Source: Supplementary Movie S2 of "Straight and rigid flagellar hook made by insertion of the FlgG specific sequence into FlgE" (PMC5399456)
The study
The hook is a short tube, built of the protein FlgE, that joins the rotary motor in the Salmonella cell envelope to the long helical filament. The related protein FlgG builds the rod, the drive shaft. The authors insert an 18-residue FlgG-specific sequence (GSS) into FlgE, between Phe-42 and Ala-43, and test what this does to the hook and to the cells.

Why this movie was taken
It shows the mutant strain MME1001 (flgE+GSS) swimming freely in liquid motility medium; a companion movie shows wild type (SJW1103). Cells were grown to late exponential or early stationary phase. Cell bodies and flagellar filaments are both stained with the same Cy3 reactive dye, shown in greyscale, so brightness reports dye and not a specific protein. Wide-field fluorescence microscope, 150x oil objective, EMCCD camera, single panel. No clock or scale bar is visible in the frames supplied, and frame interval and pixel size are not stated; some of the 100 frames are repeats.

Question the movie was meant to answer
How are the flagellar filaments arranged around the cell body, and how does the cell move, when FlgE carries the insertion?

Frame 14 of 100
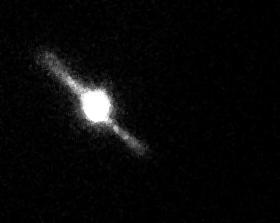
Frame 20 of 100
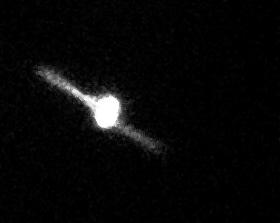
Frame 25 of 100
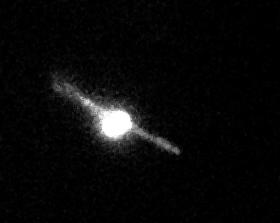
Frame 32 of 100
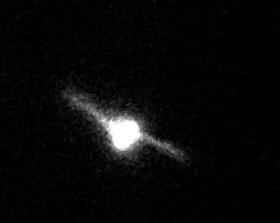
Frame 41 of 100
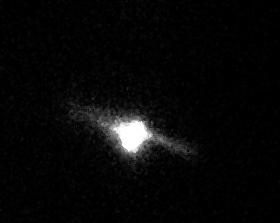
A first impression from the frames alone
The body keeps rolling although two opposed pushing groups should partly cancel each other's torque. Seen: the cell keeps filament groups at opposite ends of one axis, yet a flank stub and the body outline repeat about every eight frames through the whole sequence, so the body turns steadily. Established: left-handed filaments turning counterclockwise, each viewed from its own tip toward the cell, push on the body. Two such groups facing each other turn in opposite absolute senses, so their reaction torques on the body subtract, as their thrusts do. Inference: the regular roll is informative and does not follow automatically from turning motors. Either the longer rear group supplies clearly more torque, or the shorter front group is weakly driven or passive, or it turns clockwise as a left-handed helix. In the last case it would pull, and both torques would add. The notes assumed two opposed pushers and did not separate these cases.

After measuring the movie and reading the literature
Cell with opposed flagella still rolls steadily
One Salmonella cell with stiffened flagellar hooks and filaments at both ends rolled steadily about its swimming axis for about twelve turns, which is expected if one end drives harder than the other, although the movie does not show which way either end turns.

What this movie cannot show comes first: which way each filament group turns, its handedness, and how many filaments it holds. The cause of the roll is therefore untested. The evidence is one mutant cell in one movie.

A swimming bacterium's body turns against its flagella. Here the hooks are stiffened, filaments stay at both ends of one axis, and the first reader asked why the body rolls when two opposed pushing groups should cancel each other's torque.

The roll is real in this cell. Filament angles, brightness and the side showing a short stub repeat every 7.9 frames, and image similarity returns at lags of 8, 16, 24, 32 and 40 frames, giving about 12.6 turns. The rate is nearly constant: 7.6, about 8.2 and 7.6 frames by thirds. The stub's side-to-side motion is a quarter cycle from the front group's, with the same sense in 12 of 12 blocks. Simulated rocking with the same noise never did this in 1,000 trials; simulated rolling did in 56%. Rear-group brightness did not show the expected quarter-cycle shift, and body outline supports rotation only in the second half. Both groups lean to the same flank as a shallow V carried round with the body, as stiff hooks might give.

The puzzle is weaker than stated, because cancelling needs equal groups. The rear group is brighter and wider and the cell moves away from it. The mutant averages 1.9 filaments per cell, so exact balance should be uncommon. Unequal pushers are my preferred reading, at about 60%. Against it, the in-focus brightness ratio falls to 1.2 in one part of the movie, two ridges were found in 0 of 100 frames, and roll period does not follow the brightness ratio. A passive front group (20%) or a clockwise pulling front group (10%) remain. Distance per turn cannot separate them. The wild-type movie could not serve as a roll control.

The source paper's four figures and supplement show the arrangement, straight hooks, few filaments and poor swimming, not roll or torque. The reasoning is already in print for Helicobacter suis with two extended bundles: equal counterclockwise bundles give zero rotation, and some cells appear not to rotate. Stiff-hook theory predicts thrust that largely cancels.

So the observation is confirmed and sharpened. The interpretation is partly supported: the first reader listed the favoured case but could not choose, and I can only rank it. What is left as new is one measured example. High-speed imaging of each group's helix and sense, or a counterclockwise-locked strain, would decide.

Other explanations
(a) Front group passive or weakly driven: 20%. Same predictions here; blur of the front group can come from body roll alone.
(b) Front group turns clockwise as a left-handed puller, torques adding: 10%. Not excluded. Distance per turn cannot separate it: in the H. suis two-extended-bundle model speed and roll scale with the same combination of rotation rates (Eq. 3). Slow travel is weak evidence against (wild type 4.26 px/frame in its own pixels with a smaller imaged body), but scale and frame interval are unmatched.
(c) Balanced groups with off-axis mounting alone: 5%. The shallow V is seen, but a 10 deg offset in the H. suis model gave 0.2 Hz, nearly perpendicular to the body axis.
(d) Rocking or artefact: 1%; rejected by the synthetic comparison and the 12/12 loop sense. Aliasing is not formally excluded: it would change the rate and not the existence of rotation. A discrete stub in single frames makes it unlikely unless exposures were very short.
Remaining 4%: other.

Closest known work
Nearest: PMC6158295 (opened), Helicobacter suis with two extended bundles. Same: some such cells do not appear to rotate; equal counterclockwise bundles are calculated to give zero travel and zero rotation; asymmetry restores motion. Differs: natural bipolar bundles, and its angle method does not capture roll in that mode.
PMC6048115 (opened): theory of stiff-hook peritrichous cells; opposed filaments nearly cancel thrust, flexible-hook cell about five times faster. Body rotation is in the model, but roll is not reported in the passages read.
PMC7332011 (opened): Campylobacter with opposed flagella; 55% of broth cells had both extended and still swam. No torque or roll balance in the passages read.
Not opened: PMC3434748 (stiff E. coli hooks, unavailable); Murat 2015, seen only as a citation.
Left as new: a measured, phase-coherent roll in one stiff-hook Salmonella cell with filaments at both ends.

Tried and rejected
Rocking (synthetic control). Repeated frames as cause. Saturated body outline as main evidence (set aside). Wild-type roll as control (inconclusive). Two-ridge detection in the rear group (0 of 100 frames). Brightness ratio as a torque measure (period does not follow it). Distance per turn as a test between unequal pushers and push-pull (cannot separate). Rates in hertz or micrometres (no frame interval or scale; image looks upsampled).

